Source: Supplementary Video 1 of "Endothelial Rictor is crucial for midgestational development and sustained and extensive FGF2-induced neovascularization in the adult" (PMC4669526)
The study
The authors delete Rictor, an essential component of the kinase complex mTORC2, in mouse endothelium (tamoxifen-inducible VE-Cadherin-CreERT2) and test what it does in development and in vessel responses to wounding and the growth factor FGF2. Vessels of the striated skin muscle (panniculus carnosus) are filmed in living mice through a dorsal skinfold chamber.

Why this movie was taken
It is the baseline recording, before matrigel sealing and without added growth factor, about 3 days after chamber surgery. Injected FITC-labelled 70 kDa dextran, shown in grey, marks the blood plasma, so perfused vessels look bright. Intravital epifluorescence, stated as 20× objective. One field at a time: the first half shows control mice, the second half endothelial Rictor knockout mice. Time scale and playback speed are not stated. Partly cropped scale labels read 99.99 µm in the first frame and 49.98 µm in the last, so the magnification may differ between clips.

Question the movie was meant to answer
What are the layout, calibre and perfusion of the unstimulated skin muscle vessels in control and endothelial Rictor knockout mice?

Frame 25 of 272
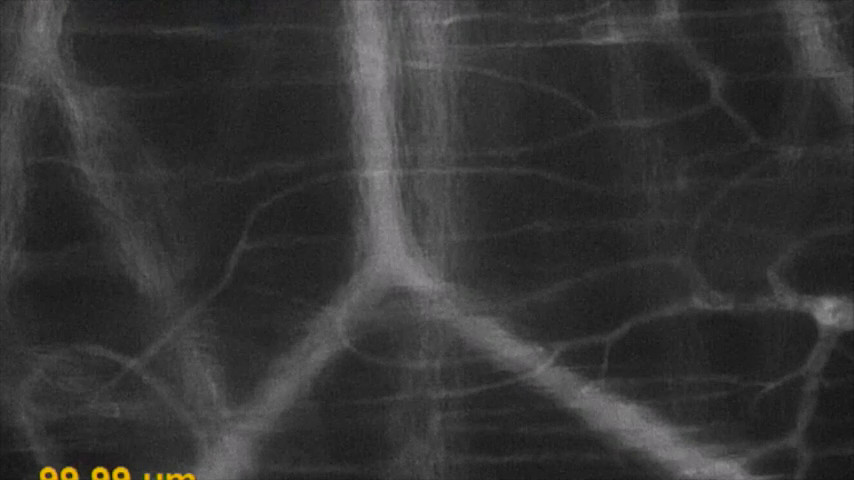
This is the microcirculation of a thin sheet of skin muscle in a living control mouse. Endothelial cells line every vessel, and in skeletal muscle generally, arterioles feed capillaries running alongside the fibres, which drain into venules. The 70 kDa dextran stays largely in plasma when the endothelial barrier is intact, whereas red cells exclude it, so the label reports perfused lumen rather than the vessel wall.

Here the network is quiescent and filled with plasma. A wide trunk forks into two similarly broad branches, probably a collecting venule with its tributaries, though one frame cannot give flow direction. Fine, nearly parallel capillaries cross the trunk's axis, presumably tracking the muscle fibres, and curved connecting vessels link them into a mesh that spreads exchange along each fibre. The lengthwise streaks on the larger vessels have held their place since the clip began, so they are probably wall or perivascular fibres rather than passing red cells. The tissue between vessels stays dark, with no obvious dextran leak; the hazier broad vessels probably lie at another depth.

Rictor lets mTORC2 phosphorylate targets such as Akt, and in cultured human endothelium mTORC2 supports migration and growth-factor-driven sprouting (PMC4546419). The comparison to come asks whether resting vessels need it for their layout, calibre and perfusion, before any FGF2 challenge.

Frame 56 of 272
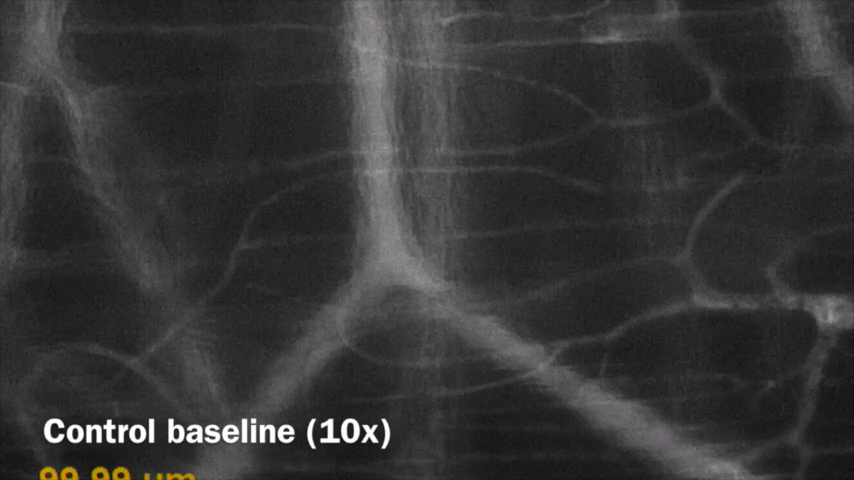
The control network keeps its layout and calibre while blood moves through its finest branches in separate columns. The trunk and its two broad branches stay equally wide and filled, so there is no sign of constriction or remodelling.

The clearest traveller is a bright plasma column. It enters a faintly labelled, curved capillary at its far end, from a fibre-aligned capillary at the edge of the field, and sweeps inward. By the current frame its leading end has reached the bend just before a brighter vessel, while the far end has already dimmed behind it. Red cells exclude the dextran, so this is probably a red-cell-poor stretch followed by a packed one. Its steady advance speaks against a lodged leukocyte, and a sprout would take hours to days. A dark gap meanwhile creeps along a capillary crossing the trunk, away from the trunk.

The whole muscle also rocks by a very small amount about every seven frames, probably with each breath, and no vessel changes width with it. The curved capillary therefore takes only about two such cycles to be crossed.

The tissue between vessels stays dark, consistent with an intact barrier. The caption says 10x, so calibres may not compare directly with the knockout clip.

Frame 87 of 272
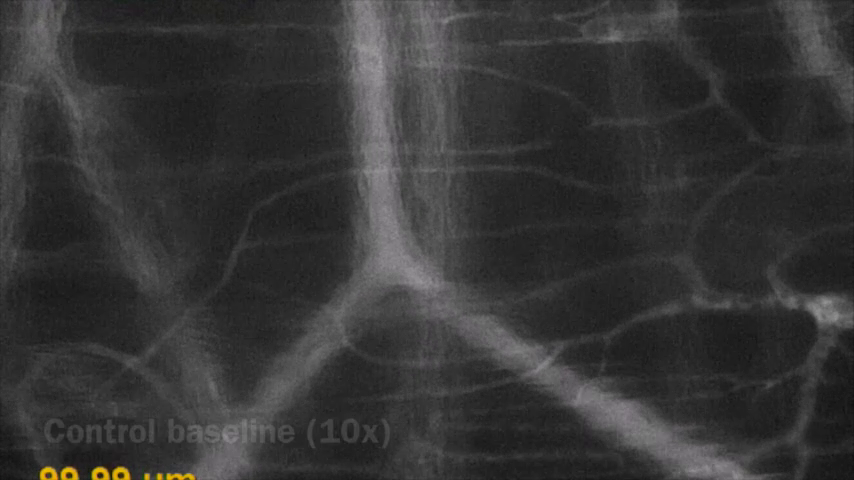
The control capillaries carry blood as alternating plasma columns and red-cell-rich stretches, while the network itself stays unchanged. In the curved capillary the bright column slows as it enters the wider mouth, passes into the brighter vessel and moves on toward a bright node there. A nearly unlabelled gap follows it, probably packed red cells, and then a second, dimmer column advances from the far end and refills the capillary to the junction. The capillary therefore never closes; it is being supplied from upstream throughout.

The same order runs through its neighbours. A dark gap keeps travelling along the lower of two capillaries that converge beyond the trunk, while streaks move faster down the upper one toward the same fork. Other small vessels also carry signal toward the bright node. Convergence of several streams makes the receiving vessel probably a collecting venule.

Flow at very different speeds in adjoining capillaries fits unequal resistance and uneven red-cell sharing at upstream forks. In resting rat muscle about 85% of capillaries carry red cells continuously (PMC8087980), so steady refilling here is expected. The trunk and its branches keep their calibre, and no dextran haze builds up. Resting control endothelium maintains a stable, retentive network despite rapidly varying contents.

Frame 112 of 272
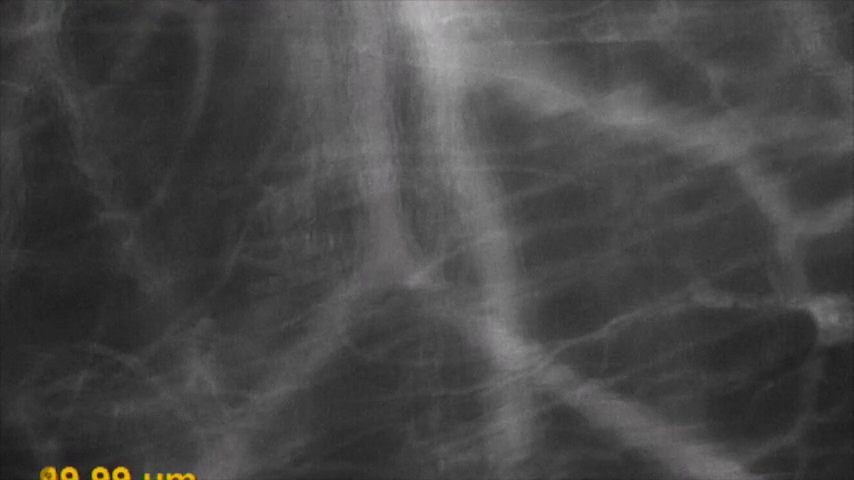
Until the clip changes, the control capillaries keep delivering plasma and red cells in discrete stretches through a fixed network. Beyond the trunk, two fine capillaries converge on a shared vessel. In the lower one, the dark gap that has been travelling away from the trunk reaches the fork, with a bright plasma column close behind it. The gap then passes into the shared vessel and runs along it to the next junction, and the plasma column fills the fork and the shared vessel after it. Flow therefore converges at the fork and leaves by the shared vessel, probably on the way to a venule. The gap speeds up once both streams join, as expected when two flows enter one similarly narrow tube. The trunk and its branches keep their calibre, and no leak appears.

The broad vessels and haze that then appear across the mesh are a dissolve into another recording: a second network is superimposed as the first fades, and the scale digits overlap. They are therefore not sudden recruitment, angiogenesis or dextran leakage. The incoming field probably has higher magnification, so its wider vessels need not be dilated, and this blend does not establish whether it is control or knockout.

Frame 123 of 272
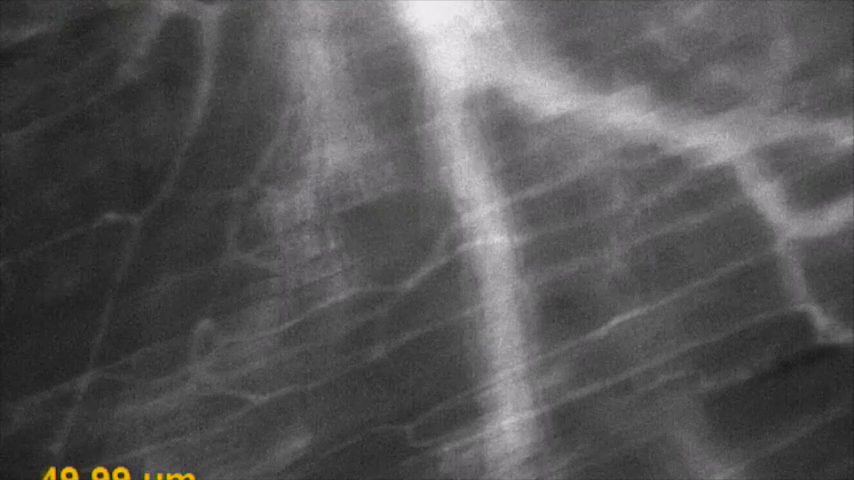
The second muscle bed is now seen almost alone, and its resting network is perfused and well organised. A broad, dextran-filled trunk is joined by an oblique branch that itself divides, while fine capillaries run nearly parallel, presumably along the muscle fibres, joined by short cross-links. Which way blood passes between trunk and branch cannot be told yet. Several capillaries continue straight across the trunk as brighter lines. They therefore probably pass above or below it without opening into it, since epifluorescence adds signal from different depths. A dimmer, hazy band beside the trunk may be its deeper partner vessel, as arterioles and venules often run in pairs.

The fading of the first trunk and fork is the end of the dissolve, not vessel regression. Many capillaries become distinct together at the end, which fits the finishing dissolve or a focus change better than recruitment, although plasma filling could contribute to the crossing ones. No focal dextran leak is evident. The genotype is unlabelled here, and the changed scale rules out comparing calibres by eye.

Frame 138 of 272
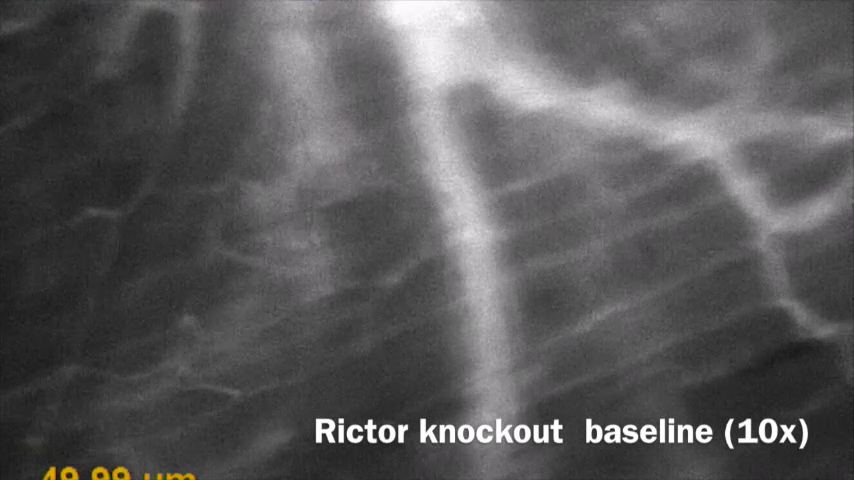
The resting muscle bed now identified as Rictor knockout keeps a perfused, branching network: the trunk, its oblique branch and that branch's divisions stay filled with dextran at steady calibre. Endothelium lacking Rictor therefore sustains open lumens here, with no focal leak or closure seen.

The muscle rocks slightly, about once every six frames, with a rhythm like that in the control and probably from breathing. At the very end the whole bed makes a clearly larger sideways step, and only then do the fine capillaries soften and dim together. Motion and loss of focus explain this better than simultaneous capillary shutdown. Because the step is larger than the rocking and out of keeping with it, breathing alone is an unlikely cause. The trunk remains bright while the capillaries crossing it blur, supporting the idea that they lie at another depth. The fine texture over the hazy band blurs with them, so it probably belongs to tissue near the capillary plane.

Both captions say 10x, weakening my earlier inference of higher magnification; with cropped scale bars, calibres still cannot be compared by eye.

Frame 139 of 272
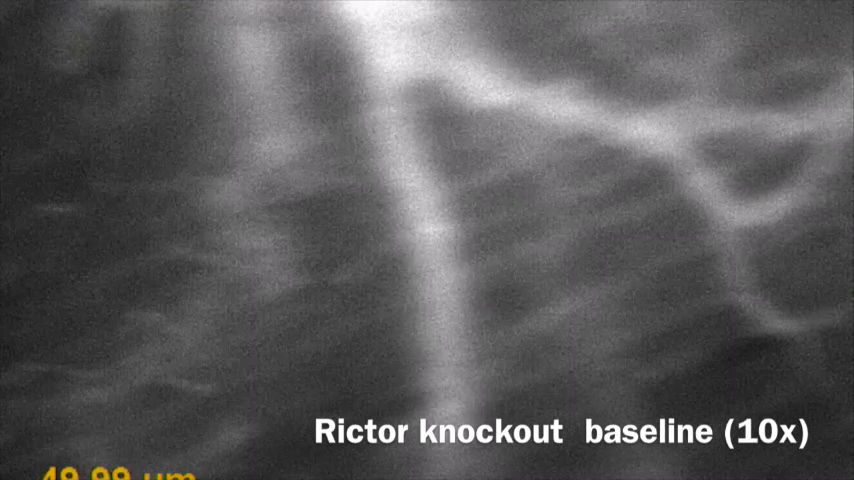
The knockout muscle bed is being carried sideways as one sheet, while its vessels themselves do not visibly change. The trunk, its oblique branch and that branch's divisions all move by about the same distance in this single step, keeping their angles and spacing, so no individual vessel is bending or constricting. The step is several times larger than the rhythmic rocking of the preceding frames and continues the last move in the same direction. Breathing is therefore not enough to explain it; a moved stage is more likely, although a muscle twitch cannot be excluded from one step.

The fine capillaries almost vanish, apart from short stretches lying along the direction of travel. Smearing during the exposure explains that selectivity better than halted perfusion, and the soft look of the whole bed suggests that defocus adds to it. The small bright spot on the trunk travels with it, so it is probably a capillary crossing or junction rather than plasma moving downstream. No dextran leak is evident, but capillary flow cannot be judged during this shift.

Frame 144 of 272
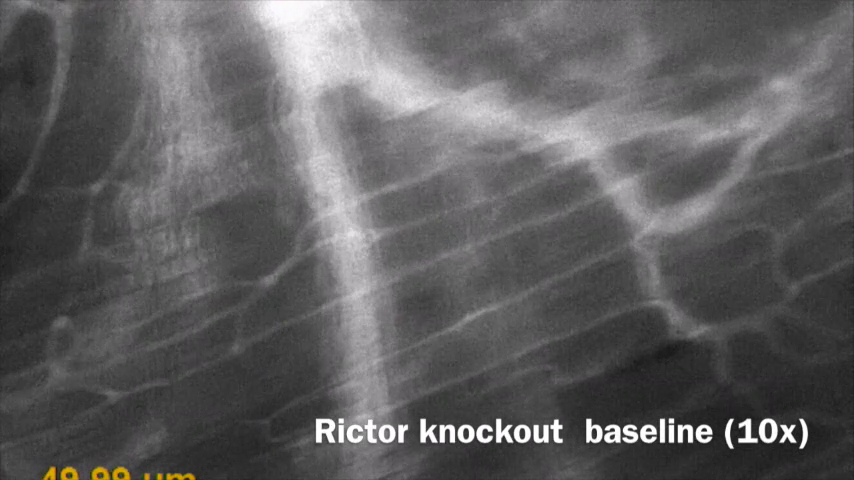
The knockout capillary bed proves intact and plasma-filled: as the muscle sheet finishes its sideways shift and settles, the capillaries reappear within a few frames, all together and across the whole bed. Refilling from a feeding vessel would instead spread along branches, so capillary flow did not need to stop and restart. The oblique branch softens while the capillaries sharpen, so a change of focal depth contributed substantially, alongside motion blur. The bed stops in its new place and does not spring back.

The bright spot on the trunk resolves into a crossing capillary. It and the capillary above it continue past the trunk and join beside the hazy band, supporting passage above or below rather than drainage into it. Fine wavy lines now flank the trunk and run along the band, so that texture may be vessel wall or perivascular fibres rather than separate overlying tissue.

Rictor-deficient endothelium thus maintains connected, dextran-filled capillaries here, without obvious focal leak.

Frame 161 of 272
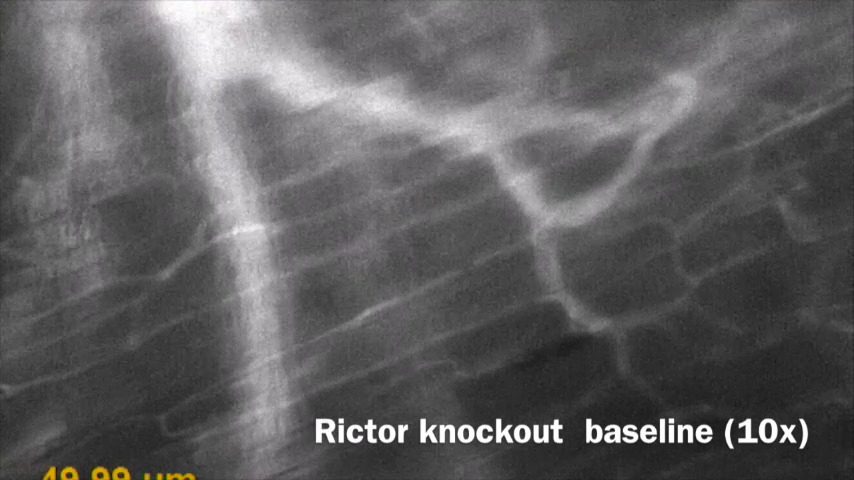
The knockout network keeps its branching pattern and calibre while the whole muscle bed travels sideways again. After a brief pause, the trunk, oblique branch and capillaries shift together in the same direction, without returning, on top of an unbroken small rocking that is probably breathing. The net travel is therefore most likely the stage being moved to survey more of the bed.

One capillary beyond the trunk hints at moving blood. A narrow dark gap appears at the end of its brightest stretch and creeps along the capillary toward the oblique branch. It is probably a red cell or small group moving slowly, and it favours the oblique branch as a drain, though the signal is faint.

Two divisions of the oblique branch appear to meet at a rounded bend, probably forming a small vascular arcade, which would give blood alternative routes, although overlap in depth could mimic the join. Newly exposed muscle also contains dextran-filled, cross-linked capillaries, so the mesh extends past the original field.

The lower capillary crossing the trunk becomes much brighter at the end, while the upper one fades over the trunk. Changing focus explains this at least as well as passing plasma. No focal leak appears.

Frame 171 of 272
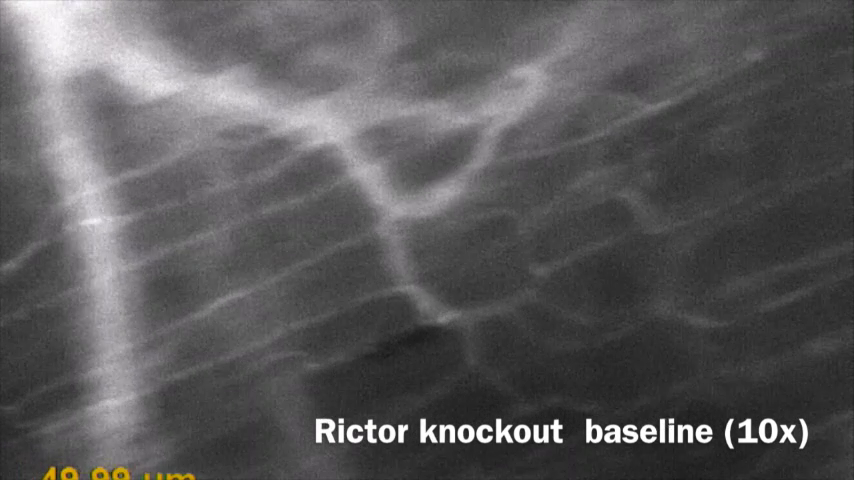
The knockout network does not visibly remodel: the trunk, oblique branch and loop keep their proportions and dextran filling as the bed slides by steadily in one direction. That sustained travel, without recoil, strengthens the case for the stage being moved.

The upper capillary crossing the trunk, faint earlier, regains contrast within a few frames while the fine wavy lines along the trunk disappear. Changing focus explains both better than altered perfusion, and suggests those lines are perivascular fibres or wall structure at a different depth. The bright crossing point flickers without a lasting trend, so it does not establish plasma flow.

The loop's outer limb now also seems to reach a hazier vessel continuing beyond the bend, making the arcade I proposed less certain. Past it, more muscle carries nearly parallel, cross-linked capillaries against dark tissue, so Rictor-deficient endothelium keeps a dextran-retaining mesh there too. One cross-link fades at the end, probably from motion or focus rather than closure.

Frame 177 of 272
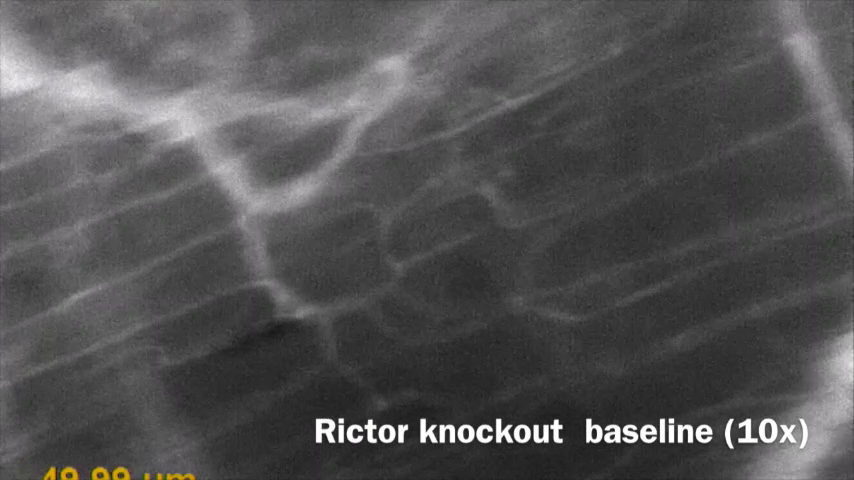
The knockout bed's capillaries can now be followed between larger vessels, showing how this muscle's exchange network is organised. Several of those passing across the trunk continue along the presumed fibre direction and appear to meet the oblique branch, which narrows and splits into capillary-sized vessels. That fits a terminal arteriole or a collecting venule in the capillary plane. The faint gap seen earlier creeping toward this branch leans toward a venule, but no flow can be read while the bed slides this fast.

As the bed keeps sliding, the trunk passes out of view and two more dextran-filled vessels enter on the far side, one fairly sharp and one broad and hazy, probably deeper. Capillaries reach toward the sharper one, so the mesh may bridge feeding and draining vessels, although overlap could mimic a junction.

The cross-link that had faded returns within a frame or two, supporting motion or focus over closure. Rictor-deficient endothelium keeps a connected, dextran-retaining mesh here, with no visible focal leak or remodelling.

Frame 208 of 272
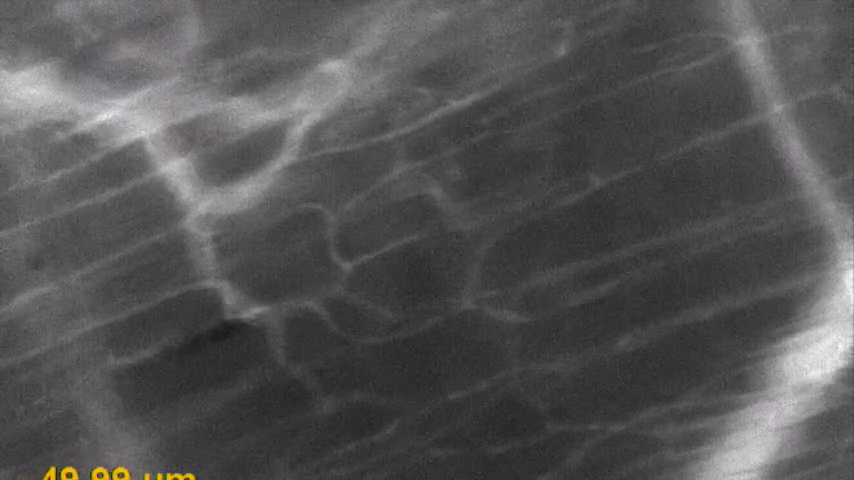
The knockout capillaries now read as a near-continuous route between two larger vessels, and blood can be seen moving along it. The tapering oblique branch breaks into fine, curved twigs. One of these sweeps to a junction farther along the bed, where straighter capillaries meet and run, presumably along the fibres, from the far vessels. The bed is nearly still for most of this interval, apart from its rhythmic rocking, and sharper focus then reveals these links. They appear together with many other fine vessels after a brief softening, so they are not new sprouts or recruitment.

Late in the interval a dark gap, probably packed red cells, enters view in one straight capillary beside the narrower far vessel. It moves away from that vessel, toward the junction, with plasma closing in behind it.

The two far vessels now appear to be one system, the narrower curving into the broad, hazy one. Not every contact is a junction, because at least one capillary continues past the narrower vessel and probably crosses at another depth.

The broad vessel's glow stays confined near its edges, probably out-of-focus plasma, with no spreading haze. Resting Rictor-deficient endothelium thus keeps an interconnected, flowing, dextran-retaining mesh here.

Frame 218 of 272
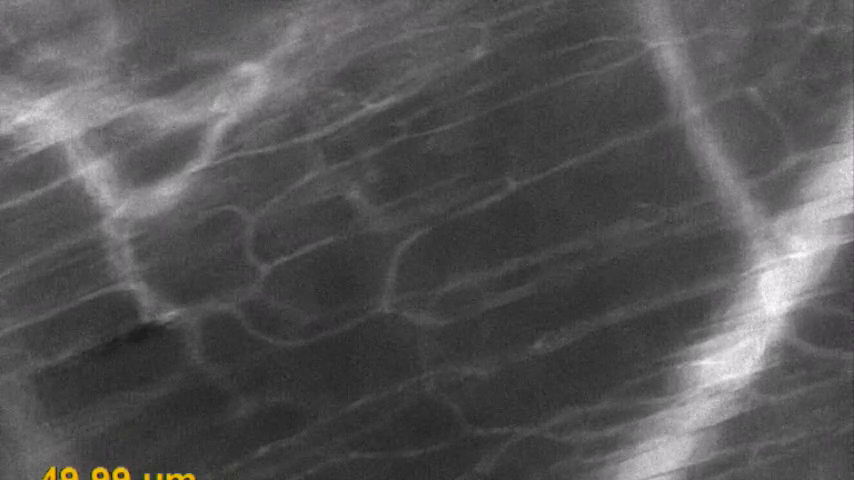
Blood keeps moving through the knockout mesh, away from the far vessels. The dark gap in the straight capillary travels past a small kink in it and on toward the curved limb that leads to the shared junction, with plasma refilling the capillary behind. By the current frame it is at the start of that limb. Neighbouring capillaries stay labelled in place, so this is a red-cell-rich stretch in transit rather than lost focus. A fainter gap moves the same way in a neighbouring capillary that also meets the junction.

The narrower far vessel meets the broad one as a side branch. As the muscle slides again, the broad vessel proves to continue on both sides of that meeting point, so I would correct my last note, where the narrower vessel seemed simply to curve into it. Overlap could still mimic the junction, and flow in these large vessels is unseen.

A bright patch beside the junction keeps its place on the vessel as the bed moves, so it is probably overlapping lumen or thinner overlying tissue. Fine streaks cross the broad vessel along the capillary direction, suggesting muscle fibres and capillaries lying over a deeper vessel. Calibres hold and no spreading leak is evident.

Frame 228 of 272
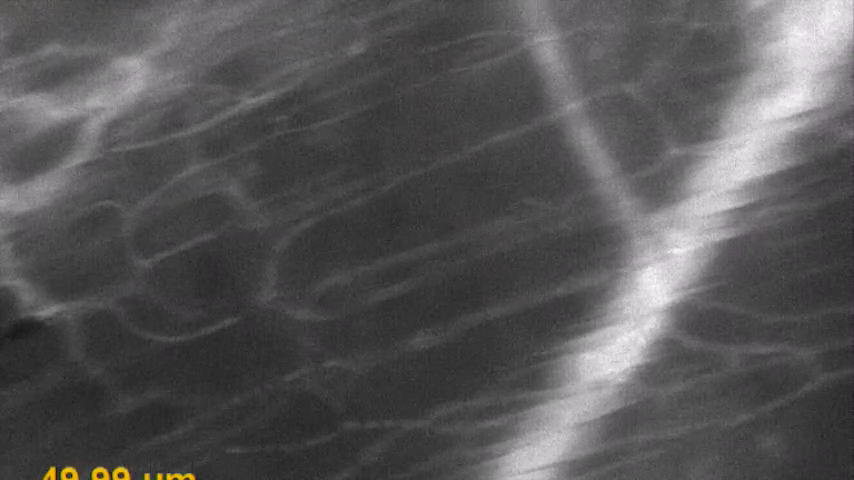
The red-cell-rich gap now passes right through the knockout network's junction, which fixes the direction of flow. The curved limb loses its dextran from the straight-capillary end, leaving a short bright remnant at the junction, and then refills from that same end. As it refills, the gap emerges on the other side of the junction: the bright column in the arc leading to the oblique branch detaches from the junction and its trailing end retreats toward that branch. Blood is therefore running from the straight capillary, through the junction, toward the oblique branch, which makes that branch probably a small collecting venule. Neighbouring capillaries stay visible, so focus is not the cause.

A lower straight capillary carries short bright dashes the opposite way, toward the broad vessel. Neighbouring capillaries along the same fibres thus flow in opposite directions, probably toward different drains.

The bed keeps sliding, bringing in cross-linked capillaries beyond the broad vessel. They reach its edge, though whether they join it or pass at another depth is unclear. Calibres hold, without visible leak, so Rictor-deficient endothelium carries moving blood through connected capillaries here.

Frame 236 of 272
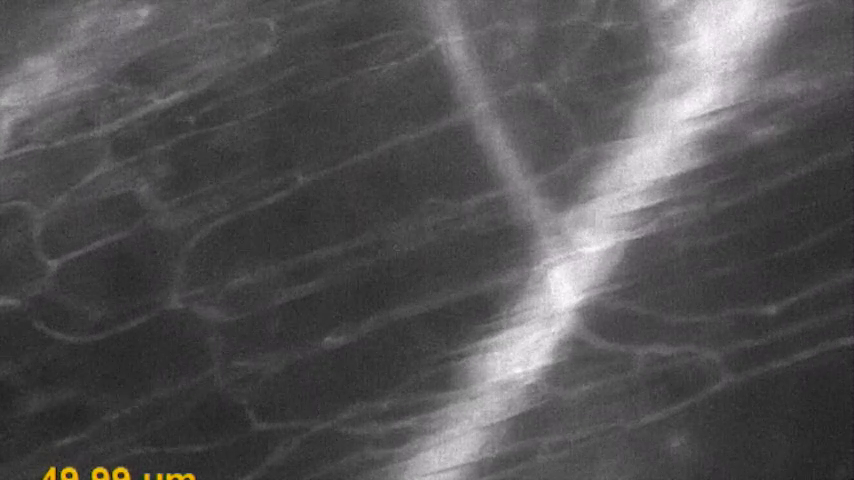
Knockout blood continues to leave this mesh by the oblique branch. The dark gap travels on along the arc, away from the shared junction, and reaches the oblique-branch end just as that end slides out of view. Plasma follows it from the junction, so the arc is labelled right up to the junction again. The order, junction first and oblique branch last, shows that the oblique branch drains this part of the bed, so I no longer regard feeding as an equal possibility.

In the lower straight capillary, bright dashes keep moving the other way, toward the broad vessel, so that vessel probably drains the other side of the mesh, unless the capillary only passes over it.

A short capillary spanning the angle between the narrower vessel and the broad one varies in brightness but shows no travelling front, so changing focus is the likelier cause.

The patch on the broad vessel gains crisp edges between fibre-aligned streaks and stays fixed to the moving tissue, which favours a gap in overlying muscle over flowing plasma. The larger vessels hold their calibre, and no haze spreads, so Rictor-deficient endothelium still contains its plasma here.

